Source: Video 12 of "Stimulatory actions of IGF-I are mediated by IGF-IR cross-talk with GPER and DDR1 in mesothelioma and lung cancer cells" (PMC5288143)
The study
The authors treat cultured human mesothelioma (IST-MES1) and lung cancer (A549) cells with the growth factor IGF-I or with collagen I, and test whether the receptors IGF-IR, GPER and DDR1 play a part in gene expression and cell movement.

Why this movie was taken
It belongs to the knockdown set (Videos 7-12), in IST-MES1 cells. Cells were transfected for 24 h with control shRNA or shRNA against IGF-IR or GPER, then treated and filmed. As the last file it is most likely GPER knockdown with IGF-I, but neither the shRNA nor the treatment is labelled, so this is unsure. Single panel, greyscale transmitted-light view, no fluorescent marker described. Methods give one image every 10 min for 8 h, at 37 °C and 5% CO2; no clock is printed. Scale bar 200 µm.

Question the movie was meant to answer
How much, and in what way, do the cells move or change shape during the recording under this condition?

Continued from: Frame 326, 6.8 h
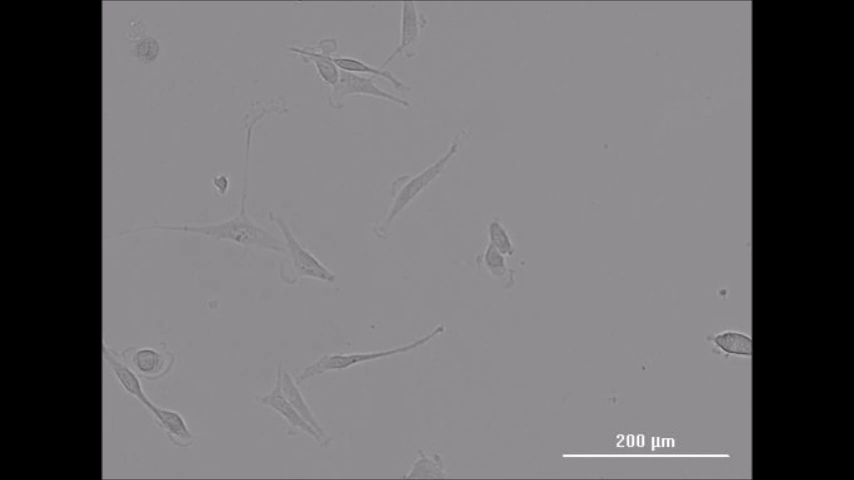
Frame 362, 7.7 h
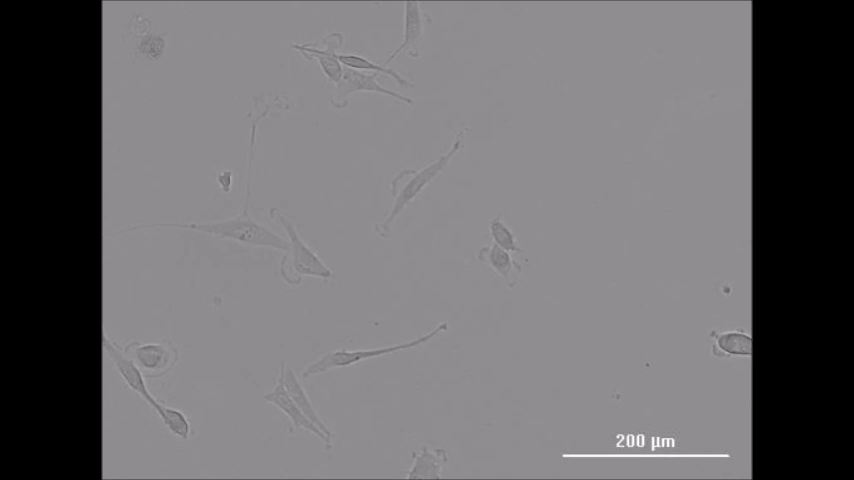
The spindle touching the two-process cell is shifting its own shape sideways. Its bare lower tip draws back about 6 µm against the substrate between 6.2 and 7.7 h, while its curled side lamella widens and the body edges farther toward its neighbour. Actin-driven spreading on one flank with myosin-driven shortening at the tip would explain this. It is the nearest thing to a polarised step so far, though the opposite end moves little. The isolated spindle nearby also broadens its side lobe, but its ends hold.

The skirted cell's body becomes oval and less sharply outlined above its persistent lower crescent, possibly flattening as it spreads, although focus could contribute. The lower of the two joined spindles next to it loses its thin end rim. The far-edge cell keeps its smooth oval shape and stays away from the debris, so its polarity is lasting, with small knobs at its exposed end. The lower mid-field cell re-extends a thin fan by 7.4 h, its outline clearer than at 6.2 h, again without moving its body.

The images at 6.9 and 7.1 h repeat 6.0 and 6.2 h. In the new ones, other spindles and both long processes stay largely in place beyond drift, so edge activity still yields little migration.

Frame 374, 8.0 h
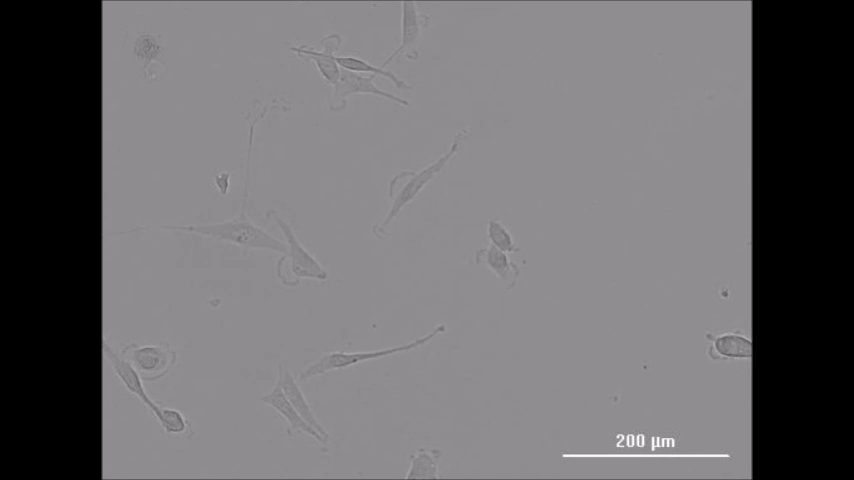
The lower of the two joined spindles abruptly pulls in its far end. It is still tapered at 7.8 h, but by 8.0 h it is a compact, rounded lobe, its outer end roughly 9-10 µm closer to its partner after the shared drift of about 4 µm is removed. A faint margin remains outside it, so the cell body has probably contracted by cortical myosin while some thin attachment stays behind. This reverses the elongation seen by 3.6 h. Early mitotic rounding is possible, but nothing shows division.

The spindle touching the two-process cell continues its slow flank spreading: its side lamella gains perhaps 3 µm and its tip shortens slightly, with little movement of the opposite end. Most other cells hold position.

Over the recording, then, these cells slowly protrude, contract and respread, with little lasting displacement. Much of the back-and-forth in the film came from repeated images; what remains is slow and mostly one-way. Adhesion release may be limiting. GPER-knockdown cells given vehicle also mostly stay put, so IGF-I produces no obvious burst of movement here, which is what would be expected if it acts through GPER. One field per condition cannot prove it.

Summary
These mesothelioma cells, given IGF-I after GPER knockdown, are built to crawl: actin polymerisation pushes out a lamella, adhesions hold it, and myosin contraction pulls the body and tail along. Here the first step is easy to see, but the body follows only slightly. The film shows only about 30 distinct images; the rest are repeats inserted later, so apparent reversals were discounted and times are approximate.

- 0-2.5 h: The two-process cell and its neighbour creep together, the isolated spindle's nucleus slides along the cell, and the mid-field cell's lower fan withdraws.
- 2.6-4.0 h: The fan regrows broadly, the round cell's skirt draws in on one side, and the lower joined spindle tapers.
- 4.2-6.2 h: The two-process cell meets its neighbour, which loses its lower rim. The fan shrinks again, the skirt re-forms as a crescent on the other side, and the far-edge cell becomes oval.
- 7.2-8.0 h: The neighbour's tip draws back as its side lobe widens, and the lower joined spindle contracts.

Adhesion release probably limits travel, but adhesions were not imaged.

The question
The cells change shape but move little. Of 13 bodies, the median net shift is about 5 µm after drift correction. The two-process cell's body moves about 16 µm and its neighbour's about 10 µm, toward each other. The isolated spindle's nucleus moves about 15 µm between anchored ends, and the lower joined spindle's body about 12 µm as it tapers and contracts. Shape change is mostly slow: the mid-field fan completes one withdrawal and regrowth by 4.0 h, then shrinks and partly returns.

GPER-knockdown cells given vehicle also shift by about 5 µm at the median (13 bodies), though two spindles round up. Control-shRNA cells given vehicle shift by about 8 µm (12 bodies). These are rough tracks from one field each. They show no obvious IGF-I response without GPER, as expected from other cancer cells where IGF-I-driven migration needs GPER (PMC4351617). No film of control-shRNA cells given IGF-I was found: the file following the control-shRNA vehicle film is an identical copy of it. Knockdown was not shown, so the cause stays open.

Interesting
1. Side lobes on the isolated spindle and on the two-process cell's neighbour persist and widen, while the neighbour's tip rim is lost. Protrusion off the long axis may be poorly coupled to traction. I am fairly sure of the shape, unsure of the meaning. Imaging actin and paxillin with traction force microscopy, in control and knockdown cells, would test it.

2. The mid-field cell resolves gradually into two lobes, clearly outlined by 3.4 h, without visible mitotic rounding. It could be two cells already pressed together, late separation of daughters, or one cell constricting. I favour two cells, with moderate confidence. Nuclear and membrane labels, filmed from earlier, would decide.

3. The two-process cell and its neighbour converge, appear to touch by 4.2 h and stay together, with no obvious recoil. This could be mutual attraction, contact-stabilised adhesion or chance. The approach is fairly certain, the cause is not. Tracking many pairs against randomised pairings, with cadherin imaging, would test it.

